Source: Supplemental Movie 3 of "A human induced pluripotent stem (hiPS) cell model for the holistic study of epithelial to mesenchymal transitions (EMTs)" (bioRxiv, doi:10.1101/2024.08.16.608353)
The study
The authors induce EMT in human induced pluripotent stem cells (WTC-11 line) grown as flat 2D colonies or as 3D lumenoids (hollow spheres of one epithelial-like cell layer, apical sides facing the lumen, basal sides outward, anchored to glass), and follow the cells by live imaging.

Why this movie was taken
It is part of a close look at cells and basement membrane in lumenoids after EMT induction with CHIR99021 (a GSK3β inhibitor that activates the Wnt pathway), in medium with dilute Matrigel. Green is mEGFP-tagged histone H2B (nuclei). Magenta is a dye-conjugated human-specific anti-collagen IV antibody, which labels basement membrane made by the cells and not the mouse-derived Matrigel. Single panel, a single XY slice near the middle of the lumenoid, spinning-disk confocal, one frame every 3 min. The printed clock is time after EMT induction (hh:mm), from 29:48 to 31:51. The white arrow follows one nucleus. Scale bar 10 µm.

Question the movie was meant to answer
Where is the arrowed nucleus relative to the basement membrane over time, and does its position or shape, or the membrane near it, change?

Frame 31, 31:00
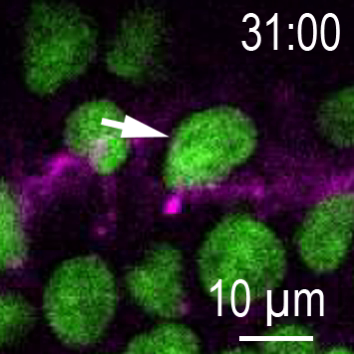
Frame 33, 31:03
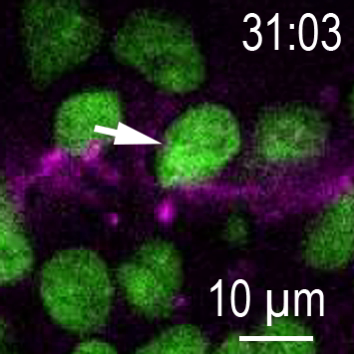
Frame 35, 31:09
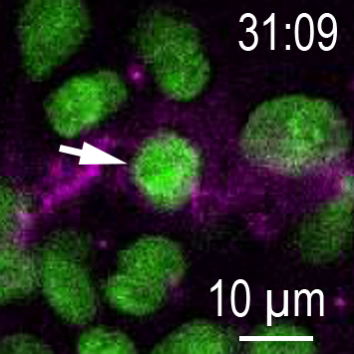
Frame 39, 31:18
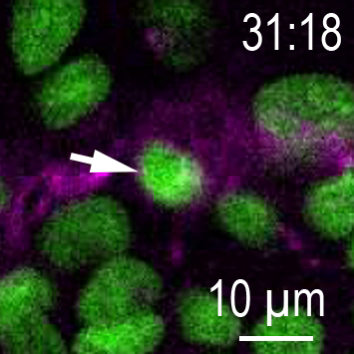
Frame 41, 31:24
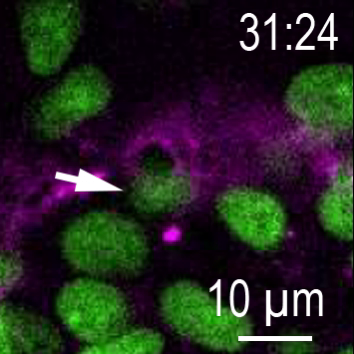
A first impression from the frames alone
The arrowed nucleus leaves, slips back into the gap and probably leaves again. Seen: the arrowed nucleus lies outside the collagen IV layer at 31:00-31:03. At 31:09-31:18 it sits level with the layer, with collagen IV overlapping its edge. At 31:24 it is dim and further in, and at 31:30-31:33 a wedge and tail of H2B lie in the gap before the arrow follows a profile outside. Neighbouring outside nuclei move outward during the return, so bulk drift does not explain it. Inference: crossing may be reversible until the cell gains outside traction or releases an inner attachment. EMT invasion is usually pictured as one-way. The dimming and later overlap leave the second exit less secure than the first.

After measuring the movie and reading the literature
Escaped nucleus returns to the membrane gap
One nucleus that had left a hollow ball of human stem cells came back to the gap in the surrounding membrane within about an hour, an event the authors already publish as a reversible crossing, although this single optical slice does not show it passing fully back inside.

The tests that would settle this finding could not be run: there is no z-stack, so no 3D distance to the membrane, and no mosaic label or inhibitor. One test that could be run came out against a crossing in this slice.

The question is whether a cell that has pushed out through its basement membrane is committed. The evidence here is one nucleus, returning once, in 1 of 3 movies; the other two follow single outward exits and are too short to be controls.

The nucleus does come back to the membrane. It lies wholly outside at 31:00, its centroid 6.4 um from a line across the collagen IV gap. Between 31:03 and 31:09 its inner and outer edges both move inward, while outside neighbours move outward. Lumen-side neighbours do move inward in the image, so some shared motion is possible. By 31:24 its centroid is at the line, +0.5 um.

That last step is not what it seems. In the first exit, the positive control, H2B visibly passes across: lumen-side signal falls from 419k to 7k while outside signal rises from 205k to 600k. In the return, outside signal falls from 520k to 56k but lumen-side signal stays flat, 121k to 69k, and the inner edge hardly advances. The outer part of the profile simply leaves the slice; area halves and 77% of the signal goes between 31:18 and 31:27. A passage along the depth axis would look like this. So would a nucleus sinking on the outside of a membrane that is partly face-on here, as a round collagen-free hole suggests. I put full re-entry at about 45% and depth motion alone at about 35%.

From 31:33 the profile merges with others, so a second exit by the same nucleus is likely (65%) but not shown. The first reader was right to call it less secure.

The nucleus may have used one opening in and another out, since it slides left past the still-open hole. That is a lead at 20%. Reversibility ending when traction is gained or an attachment released is untested.

The event is already in the source paper: Fig. S1 prints the whole series as a reversible process and the text says cells occasionally cross both ways. Figs 3, 4 and 8 show lumenoids but no returns. The nearest other papers opened describe retracting protrusions around cancer spheroids and immune cells using weak spots. What is added is a caution: this slice shows return to the gap, not passage through it.

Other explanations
1. Depth or tilt only: the nucleus stays outside and leaves the slice along a partly face-on sheet. For: lumen-side H2B flat while outside H2B vanishes; inner edge nearly fixed from 31:09; 77% signal loss; ring-shaped hole and diffuse right sheet. Against: real inward translation at 31:03-31:09; authors' reading. About 35%, raised after a check.
2. Identity swap: the dim profile at 31:21-31:27 is another nucleus under the bright one. For: bright core with dim skirt at 31:21; share of pixels with green >130 falls 0.59->0.34->0.01. Against: 78-95% overlap over those steps; authors call it one nucleus. About 15%.
3. Drift or a moving membrane. For: inner-side neighbours also move inward. Against: distances are relative to collagen and outside neighbours move out. About 5%.
4. The later outside profile is a different nucleus, merged at 31:33. Not excluded; about 35%. (Concerns only the second exit, so it adds to the others.)

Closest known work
Nearest is the source preprint, 10.1101/2024.08.16.608353 (opened): same nucleus, same claim. Left as new here: only measurements, chiefly that this slice shows return to the gap and signal loss, not transfer to the lumen side.
PMC10605924 (opened in passages): cancer spheroids; protrusions extend and retract through basement-membrane holes and nuclei squeeze out; no returning nucleus in the passages seen.
PMC9498339 (opened, word search only): perforations grow during invasion (abstract); no return passage found.
PMC6581915 (opened in passages): immune cells use existing 1-4 um weak spots in zebrafish skin; similar hole size, different cells, no return in the passages seen.

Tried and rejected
My first reading, that the nucleus came about half-way through the layer at 31:24 (61% lumen-side share), was withdrawn: the share rose because the outer part left the slice, not because more H2B came in. Automatic collagen landmarks were too noisy; a hand-placed line with a +-8 px test replaced them. Masks at 29:51-30:09 take in part of a touching neighbour, and at 30:15-30:18 a small profile below. Hole finding before 31:24 picked nucleus interiors or other dark spots and was not used. Tracking fails after 31:30 where nuclei merge. Bleaching rejected: a neighbour stays at mean green 120-128 from 31:24 to 31:39.

